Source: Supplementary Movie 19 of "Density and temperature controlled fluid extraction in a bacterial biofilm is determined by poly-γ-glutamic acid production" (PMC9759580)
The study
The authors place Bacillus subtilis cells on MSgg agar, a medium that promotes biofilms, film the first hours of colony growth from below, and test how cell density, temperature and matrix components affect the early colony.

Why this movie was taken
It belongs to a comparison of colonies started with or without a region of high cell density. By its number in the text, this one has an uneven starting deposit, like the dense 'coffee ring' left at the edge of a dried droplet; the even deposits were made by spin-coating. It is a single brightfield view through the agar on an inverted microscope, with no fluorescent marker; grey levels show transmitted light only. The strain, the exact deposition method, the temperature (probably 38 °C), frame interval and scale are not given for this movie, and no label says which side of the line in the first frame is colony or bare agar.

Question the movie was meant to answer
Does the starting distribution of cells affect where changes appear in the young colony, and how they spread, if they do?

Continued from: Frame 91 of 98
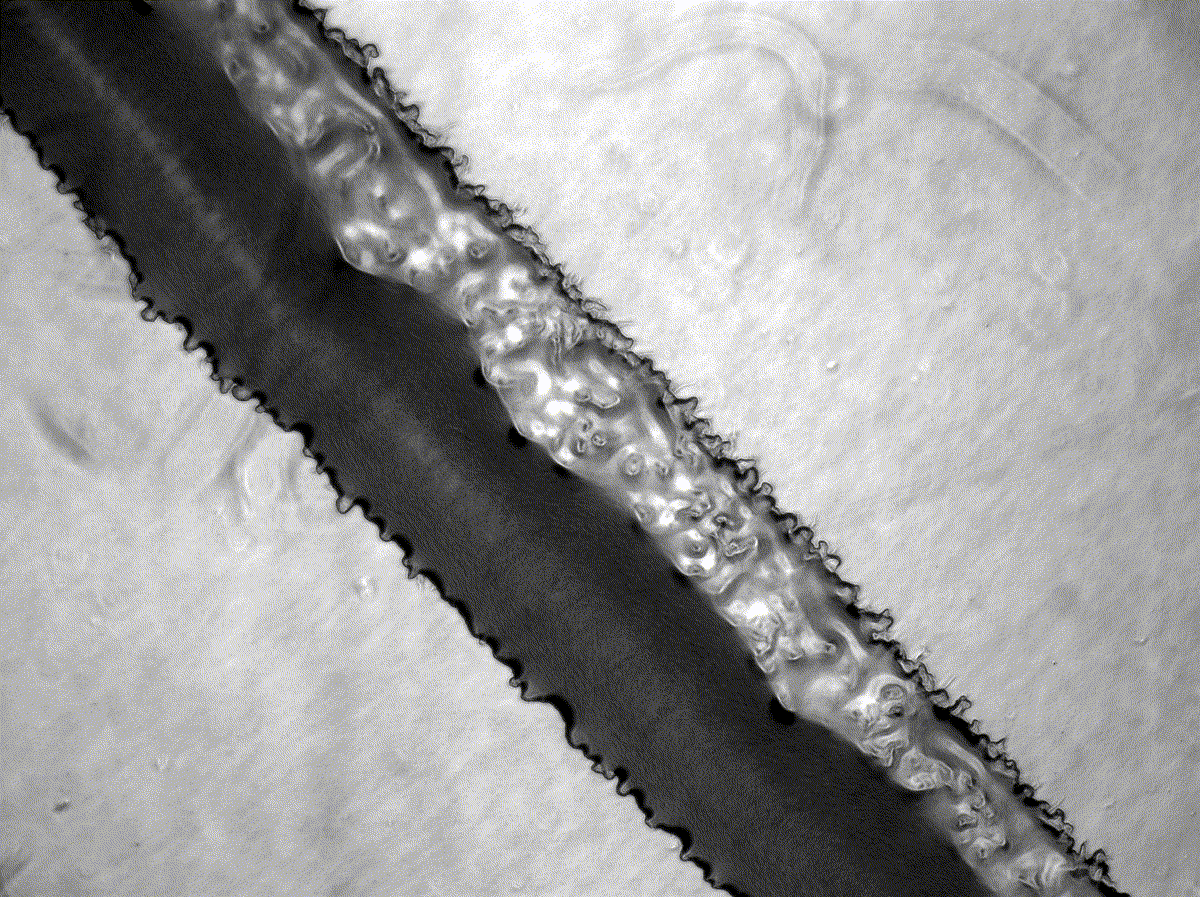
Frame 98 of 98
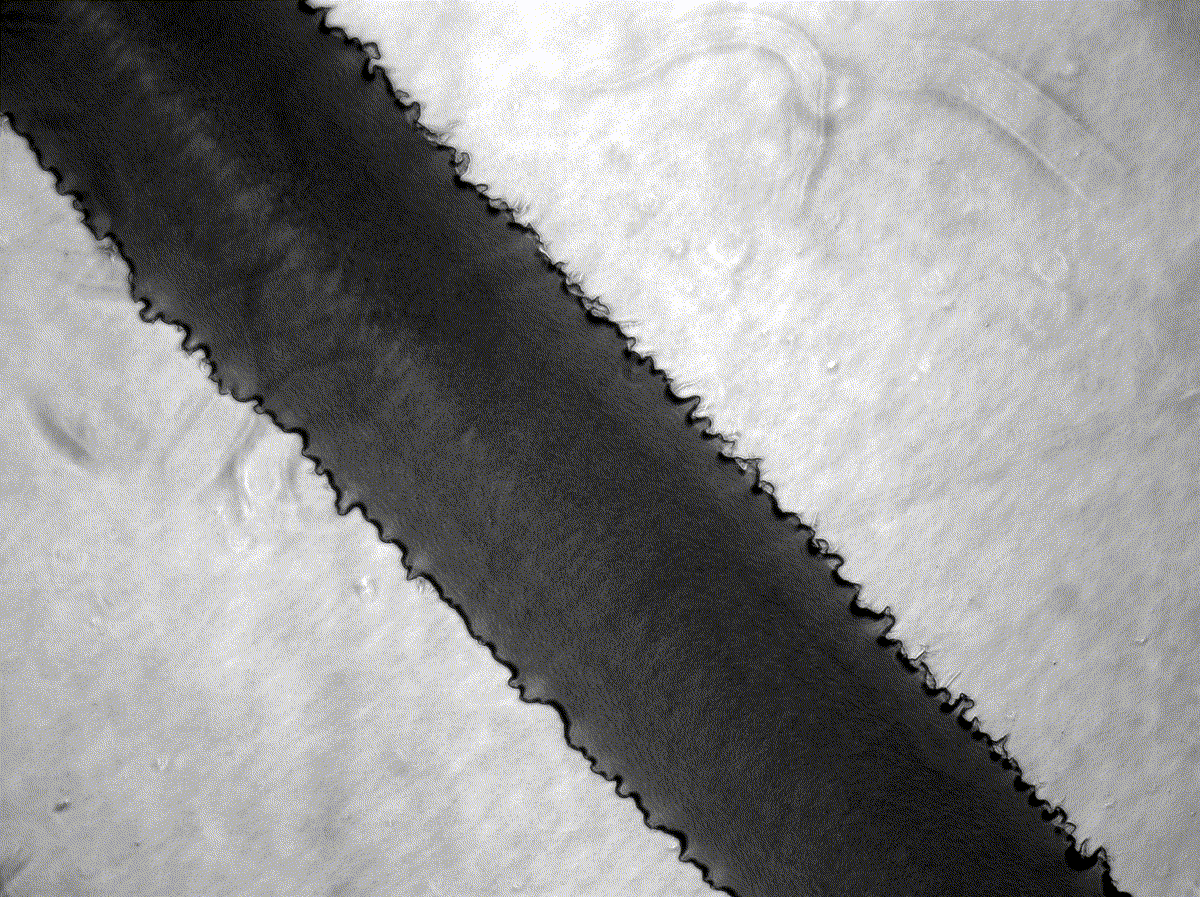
The wet transition has now crossed the whole stripe. The main front kept sweeping away from the rim, while the cells beside the far edge also smoothed and darkened, pinching the last clumps between them. These shrank into isolated islands and vanished within a few frames, leaving one continuous sheet by frame 97. This two-sided closure suggests that cells at the far edge were already primed, or wetted by fluid seeping ahead, so the front did not act alone.

The merged sheet has a fine, swirling texture and a broader, dimmer pale midline, probably a fluid, crowded suspension levelling its surface. Much of that texture is replaced from one frame to the next while the pattern of the nearby agar persists, so the contents are moving. Swimming cells are likely, since a labelled companion movie marks the same dark zone as motile cells and related fluid zones hold fast-moving cells (PMC12934947), but flow alone would look similar here. Both edges remain jagged and nearly fixed, so the mass is pinned there.

Starting density set where the transition began, and it then spread through neighbouring colonised ground. In a companion movie of a stripe with no dense rim, the layer instead smooths across most of its width within a few frames, with no band advancing from one edge, which supports this reading.

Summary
Bacillus subtilis cells grow in place on MSgg agar until crowding turns a dry-looking layer into a wet, cohesive mass. In frame 1 they form a stripe with bare agar on both sides: a sharp, dense rim along one edge, probably a coffee ring, and sparser grains thinning toward the other. By frame 27 the cells had multiplied into a coarse mat filling the stripe. By frame 53 they had closed most gaps, and the rim cells had built a dark band of clumps, probably several layers deep. These clumps became loops by frame 66. Between about frames 70 and 75 they rounded up, merged along the rim and formed one smooth ridge. Probably secreted polymers or surfactant drew water from the agar, letting surface tension level the pile. The ridge at first absorbed lobes on its outer side, then swept inward at about double its early pace while cells ahead coarsened, and by frame 91 it covered some three fifths of the stripe. Cells at the far edge then smoothed too, and by frame 97 one continuous sheet filled the stripe. Its edges covered little new agar. No real time scale is given.

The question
Yes, as far as one movie and its companion can show. In this uneven deposit, cells at the dense rim changed first: they thickened by frame 53, became wet by frame 75, and the transition then advanced across neighbouring colonised ground through frame 91. The sharp moving edge in frames 79 to 91 supports front-like spread from the dense zone. The far edge also borders fresh agar, yet it built no early ridge, so access to nutrients alone does not explain the rim's lead. In a companion movie of a stripe with no dense rim, the layer smoothed across most of its width within a few frames, starting in patches along the stripe rather than as a band from one edge. However, cells ahead of the front were maturing, and those at the far edge smoothed from their own side before closure (frames 91 to 97), so local timing also contributed. With one stripe of each kind, this supports but does not prove that starting density sets where change begins and how it spreads.

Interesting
1. The cells just ahead of the front softened into a smooth, lens-like zone before the ridge took them over (frames 81 to 91). Fluid or surfactant may seep ahead and prime them; I am confident in the zone, less in its cause. In a related strain, dark fluid zones need poly-γ-glutamate, a water-absorbing polymer (PMC12934947). Mutants lacking it, exopolysaccharide or surfactin, with tracer beads and surface-height measurements, could test this.

2. The wet mass hardly spread onto bare agar, and its edges stayed jagged (frames 79 to 98). Matrix-bound chains may pin the contact line. I am confident the edges were nearly fixed, but unsure why. Matrix mutants, or agar of different wetness, could show what holds them.

3. The final sheet has a swirling texture that is largely replaced from frame to frame (frames 89 to 98), so its contents move. A labelled companion movie calls this zone motile cells, so swimming is likely, but cells are not resolved here and flow could contribute. High-speed imaging of sparse fluorescent cells, comparing wild type with a flagellum mutant, would separate the two.

